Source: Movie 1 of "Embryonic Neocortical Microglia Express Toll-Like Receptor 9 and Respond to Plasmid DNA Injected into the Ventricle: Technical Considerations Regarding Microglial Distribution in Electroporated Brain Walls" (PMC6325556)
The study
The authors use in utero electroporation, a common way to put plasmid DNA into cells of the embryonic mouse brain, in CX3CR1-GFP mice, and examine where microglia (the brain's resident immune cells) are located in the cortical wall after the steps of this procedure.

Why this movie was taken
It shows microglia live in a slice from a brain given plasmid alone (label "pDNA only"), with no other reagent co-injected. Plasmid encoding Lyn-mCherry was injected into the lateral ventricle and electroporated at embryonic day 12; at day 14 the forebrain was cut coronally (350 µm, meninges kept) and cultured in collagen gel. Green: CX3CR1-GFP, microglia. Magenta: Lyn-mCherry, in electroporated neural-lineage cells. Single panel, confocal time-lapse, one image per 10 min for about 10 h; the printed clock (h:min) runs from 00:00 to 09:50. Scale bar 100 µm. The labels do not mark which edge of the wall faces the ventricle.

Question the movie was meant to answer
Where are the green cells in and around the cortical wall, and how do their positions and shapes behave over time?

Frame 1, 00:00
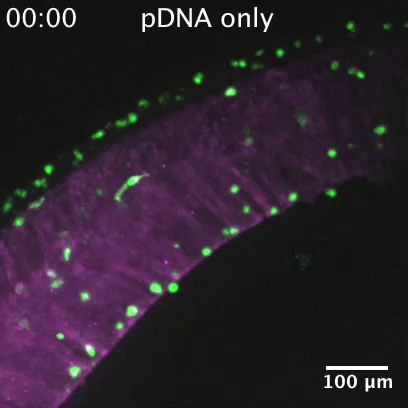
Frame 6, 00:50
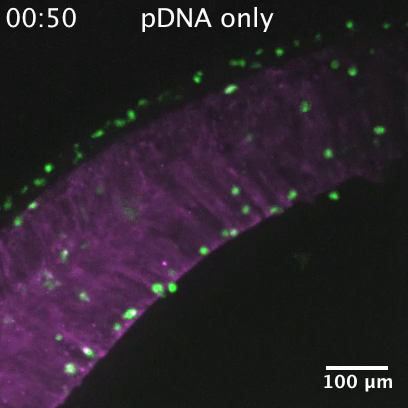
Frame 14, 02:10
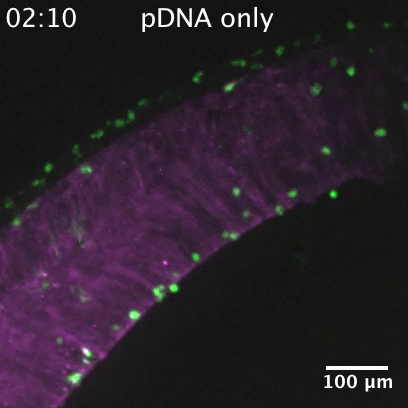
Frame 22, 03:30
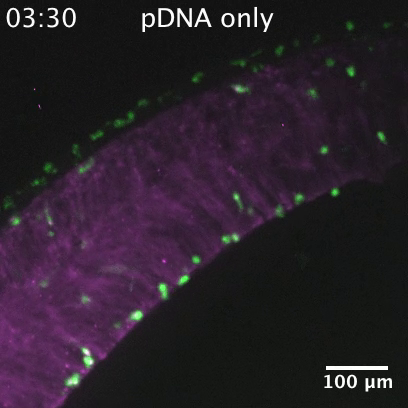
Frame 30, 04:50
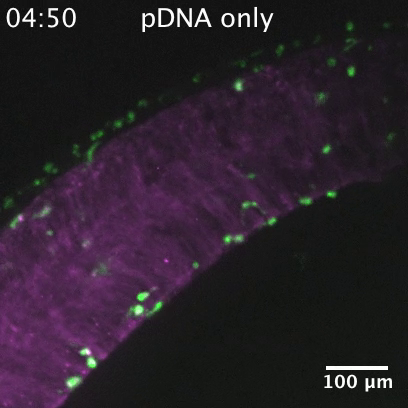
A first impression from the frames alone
Compact microglia stand along the ventricular surface for ten hours, even where few progenitors carry the plasmid product. Seen: about ten mostly round, process-poor GFP cells line the ventricular edge at 00:00 and again at 09:50, while the wall just above has only scattered cells. The alignment extends to the end of the wall where Lyn-mCherry is weak. Known: microglia of this age are usually scattered and mobile through the wall. Inference: the attraction may come from something that reached the whole lumen, such as injected DNA sensed as foreign, rather than from transfected or pulse-damaged progenitors. The slice alone cannot show cause, and intraventricular macrophages also express CX3CR1.

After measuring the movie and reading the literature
Injected DNA draws immune cells to the ventricle
In one brain slice from a mouse embryo given plasmid DNA, immune cells crowd the fluid-facing inner surface, which is the main effect the source paper itself reports and traces to the injected DNA.

Tests that came out against the first reader, or could not be run, come first. The claim that the row ignores local transfection rests on 2 of 12 surface cells at the dim end. Across eight segments, cell number leans towards brighter mCherry early on (rho 0.52, p 0.19) and shows no relation late. That neither proves nor excludes independence. "Compact" holds for 11 of 12 surface cells at the start but 5 of 10 midway and 5 of 9 at the end, and overall surface cells are no rounder than wall cells. "For ten hours" fits only some: 7 of 15 starting tracks reach the last frame, one probably a swapped identity. There is no uninjected or second pDNA-only movie, and no marker to tell microglia from macrophages.

What is seen is the row itself. Microglia normally spread through the wall at this age. Here 15 of 37 cells within 240 µm of the lumen lie in its innermost 40 µm at frame 1, more than an even spread would give (p = 0.0005). The excess survives all four detection thresholds. Early density, 8.1 per 300 µm, matches the paper's electroporated bars. The dim end keeps cells in every sampled frame. Some cells crawl along the edge and one moves off it into the lumen. Whether the row truly thins is unclear: the fall is 12-31% depending on threshold, is 29% in the other movie too, and wall and meningeal cells dim meanwhile.

With the TLR9 antagonist ODN 2088, 10 of 41 cells are in the innermost bin, not clearly above an even spread. That fits, from one slice.

The cause is untested in this movie but tested in the paper. Plasmid without pulses suffices; puncture, pulses alone and buffer do not. It depends on dose, appears by four hours, is partly blocked by ODN 2088 and persists with endotoxin-free plasmid, though at a higher dose, so endotoxin contributes. This supports the reader's inference that injected DNA, not transfection or pulse damage, draws the cells.

An earlier paper saw amoeboid cells lining the ventricle after electroporation. A later one found CD206-positive macrophages on the uninjected E12.5-13.5 surface, lost from cryosections. Some cells here may be such macrophages, but that does not explain the excess over the paper's controls.

Verdict: a real pattern and a sound inference, already the paper's headline. Only single-slice movement details are left over.

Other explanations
(a) Transfected or pulse-damaged progenitors attract the cells: about 3% as main cause. For: early surface count leans towards brighter mCherry (rho 0.52, p 0.19). Against: plasmid without pulses suffices and pulses alone do nothing.
(b) Endotoxin as main cause: about 7%; as contributor, likely. For: 25 pg LPS is enough and the standard preparation is estimated to carry more; the effective dose rises when endotoxin is removed. Against: endotoxin-free plasmid still works.
(c) Resident CD206+ intraventricular macrophages: about 40% that they form a real share of this row (this overlaps the main explanation), about 2% that they explain the whole excess. For: they adhere to the uninjected E13.5 surface, are kept in agarose-embedded vibratome slices and lost from cryosections; one cell moves from the edge into the lumen. Against: fewer at E13.5 than E12.5 (E14 not covered); the paper's own controls lack the excess, with mid-wall bins depleted and total unchanged. GFP cannot separate the types.
(d) Slice-culture effect: under 3%. Against: the row is present in frame 1 and fixed brains show it.

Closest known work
Nearest: PMC6325556 (source, opened): same effect, same movie, same proposed cause. Left over: only single-slice cell tracks and an inconclusive local-mCherry comparison.
PMC5998590 (opened at passages): electroporation at E14.5 raises amoeboid Iba1+ cells lining the third ventricle, and seems to affect the contralateral side. Same: rounded cells at the ventricle, not confined to the patch. Differs: fixed tissue, hypothalamus focus, and, in the passages read, no separation of DNA from pulses.
PMC11457502 (opened at passages): CD206+ macrophages adhere to the ventricular surface in uninjected E12.5-13.5 Cx3cr1-gfp brains. Same: GFP cells on this surface. Differs: no plasmid, younger.
PMC7758622 (not opened; search result only): ventricular macrophages need a Csf1r enhancer; bears on identity only.

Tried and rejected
Global-threshold edge: merged lumen with outer background; replaced. Surface cells rounder than wall cells: no (1.34 vs 1.37). Surface density independent of mCherry: not established. Biological thinning of the row as a pDNA effect: dropped, as the fall is 12-31% by threshold, 29% in the ODN 2088 movie, and meninges and wall dim. Whole-frame shift in a check included part of the frame near captions; redone without them. Tracks in the crowded group at arc 180-260 µm may swap, so that group is described by eye.

